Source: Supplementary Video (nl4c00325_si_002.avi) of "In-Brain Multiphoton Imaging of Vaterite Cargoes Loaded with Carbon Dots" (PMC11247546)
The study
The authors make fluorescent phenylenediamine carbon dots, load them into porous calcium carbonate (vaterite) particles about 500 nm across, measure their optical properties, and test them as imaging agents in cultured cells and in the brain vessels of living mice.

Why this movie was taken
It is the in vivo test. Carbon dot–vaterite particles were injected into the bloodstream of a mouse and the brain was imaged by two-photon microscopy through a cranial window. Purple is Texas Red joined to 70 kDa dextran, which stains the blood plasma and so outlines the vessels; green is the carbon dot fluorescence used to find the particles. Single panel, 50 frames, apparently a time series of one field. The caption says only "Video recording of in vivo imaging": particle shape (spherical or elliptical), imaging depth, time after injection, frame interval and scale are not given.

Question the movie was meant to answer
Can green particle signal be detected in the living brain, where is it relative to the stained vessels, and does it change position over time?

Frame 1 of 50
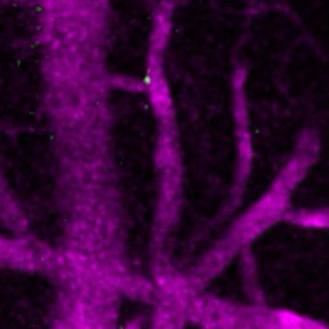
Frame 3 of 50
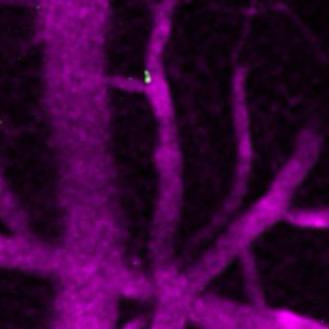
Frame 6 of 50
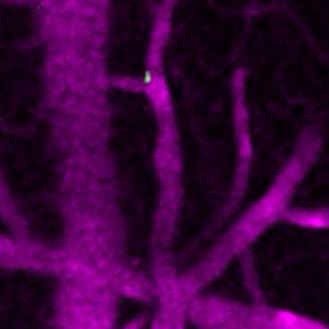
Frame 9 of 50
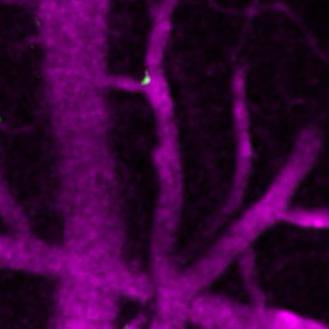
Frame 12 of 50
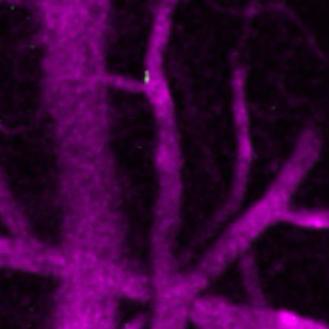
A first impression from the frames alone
One capture site that appears to go through single, double, empty and single states. Seen: frame 1 shows mainly one compact source at the near site. A two-part source is present from about frame 3 to 27, the site is empty at frames 29-31, and one compact spot occupies the near site from frame 32 to the end. The notes read the two-part form as one tilting cluster. Across the whole movie, the start and end states look alike, so stepwise occupancy is an alternative: a second particle joins, both leave, and another binds at the same place. Inference: a discrete sticky patch, such as disturbed flow at a branch, an endothelial cell border or a wall-associated phagocyte, could repeatedly hold particles. Frame 1 is noisier and neighbouring frames look blended, so the first transition is weakly supported. Refocusing or turning remains possible.

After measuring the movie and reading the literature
Particle spot vanishes and returns at branch corner
In one recording of a live mouse brain vessel, a bright two-part particle signal at a branch corner vanished within about a frame, and roughly a sixth of a second later one compact spot appeared at nearly the same point, but the movie cannot show whether it was a new particle or the old one back in view.

This report rests on one site, one loss and one return. The tests that would decide the cause, a fast z-stack, wall or cell labels and a second injection, cannot be run on the movie.

The corner where a short branch meets a mid-sized brain vessel carries the most persistent green signal. Through most of frames 1-27 it has two parts, 6-7 pixels apart. Both are gone by frame 29, and one spot returns at the lower position, 37, 107 and 145 counts in frames 32-34. Frames are averaged with neighbours. An instantaneous arrival would give 36, 109 and 145, so the return is a step. The loss takes about one raw frame, although the upper part lags slightly.

The proposed first step, one particle joined by a second, fails. The upper part is already faint in frame 1, grows, nearly fades at frames 9-11 and grows again. Later a lone spot varies about two-fold, so brightness cannot count particles. The spacing, about 5 micrometres by a rough scale, is too large for one 500 nm particle; two particles, an aggregate or a cell carrying particles remain open.

Was the corner refilled by another particle? In favour are the abrupt steps, the absence of the upper part afterwards, the dark corner before injection and a second particle passing at frames 36-38. Several measurements count against it. The 0.8 pixel offset on return is smaller than the wobble of the vessel wall. My focus check, when tested with artificial blur, would miss a blur of 1 pixel, so a small depth shift is not excluded. The field is noisier at frames 30-32, and other spots appear elsewhere at 30-33. Against a common depth movement, the two parts fluctuated independently beforehand (r = -0.02), and darkness began before the disturbance. I rate a new particle at 40% and the old body returning to view at 45%. Sticky wall, disturbed flow and phagocyte are untested.

The paper shows half of this. Figure 5c takes frames 29-41 at 30 per second, from dark corner to persistent spot, and calls it movement of a single composite; Figure 5d at t = 0 shows the two-part signal. It does not plot the loss or discuss recapture. The nearest outside paper that I opened saw nanoparticles on mouse brain vessel walls without any preference for branching points; tumour cells do arrest at bifurcations. What remains new is a single ambiguous event, useful mainly as a caution that Figure 5c need not show one moving particle.

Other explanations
(B) Same body out of the thin focal plane, swung away or locally shifted in depth during frames 28-32: about 45%, including small bulk depth shifts. For: same place, similar brightness, upper part earlier dips to 30-44, other spots become visible at 30-33, field disturbed at 30-32. Against: abrupt steps; lower part never fell below about 96 in frames 3-27; vessel widths and slope normal, although this excludes only a large shift; darkness begins at 28, before the disturbance.
Large refocus or lateral brain motion: under 5%. Global drift at most about 0.25 px; blur of 2 px or more would have lowered the slope to 0.87 whereas frames 28-32 give 0.99-1.09.
Four-state stepwise occupancy (one, two, none, one): under 10%. Upper part already present faintly in frame 1, nearly lost at 9-11; a single late spot alone varies about two-fold (fit 91-195), so brightness cannot count particles.
Particles on or in a blood cell: a variant of A or B. The 6-7 px spacing is about 5 micrometres by my rough reading of the 30 micrometre bar, larger than one 500 nm particle. No cell label; near-simultaneous loss permits but does not prove linkage; uncorrelated brightness gives no support to a rigid pair.
Codec, averaging or detector artefact: about 5%. Averaging and black clipping are present, but red and green agree.
Tissue autofluorescence: unlikely, corner dark in the one baseline panel, though other specks are present there.
Heartbeat-linked brightness: peak 5.45 frames, p = 0.29 against filtered noise, not supported.

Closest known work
PMC11247546 (source, opened): same event's second half, Figure 5c. Left as new: only the preceding two-part signal and its loss, and the possibility of reoccupation.
PMC8257611 (opened, passages): nearest outside paper. Two-photon imaging of single nanoparticles on mouse brain vessel walls; targeted ones bind capillaries and venules, untargeted do not; no preference at branching points, which speaks against a general branch-capture claim. Differs: liposomes, receptor binding, hours.
PMC8636484 (opened, passages): tumour cells arrest at the low-flow carina of bifurcations in model, microchannel and mouse. Same idea of geometry; differs in cells, large vessels, no sub-second reuse of one spot described in the passages read.
PMC7928530 (abstract only): simulated tumour cells adhere more at microvascular bifurcations.
PMC5712576, PMC11615809, PMC10674452 (abstract openings only): near-wall travel of stiff cells; nanoparticles and neutrophils in vivo.

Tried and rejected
A check measured the wrong rows and checks viewed too low a crop; replaced by checks. Temporal deconvolution oscillated, so only forward-filter predictions were used. Fine-structure correlation was rejected as a focus test because artificial blur raised it; the slope test detects only blur of about 1.5-2 px or more. Position offset and narrower spot (sigma about 1.8 versus 2.1) rejected as evidence of a new particle: wall wobble and green clipping could explain them. Counting by brightness rejected. A ripple measure by Fourier peak did not isolate the visible chequer pattern, so its timing rests on viewing and on noise SD. Search for a departing fragment in frames 27-33 found none above weak noise-level maxima. Heartbeat modulation not above noise. Weaker recurrent flickers at the left edge, (47,32) and (23,35), show recurrence of faint green alone does not prove capture.

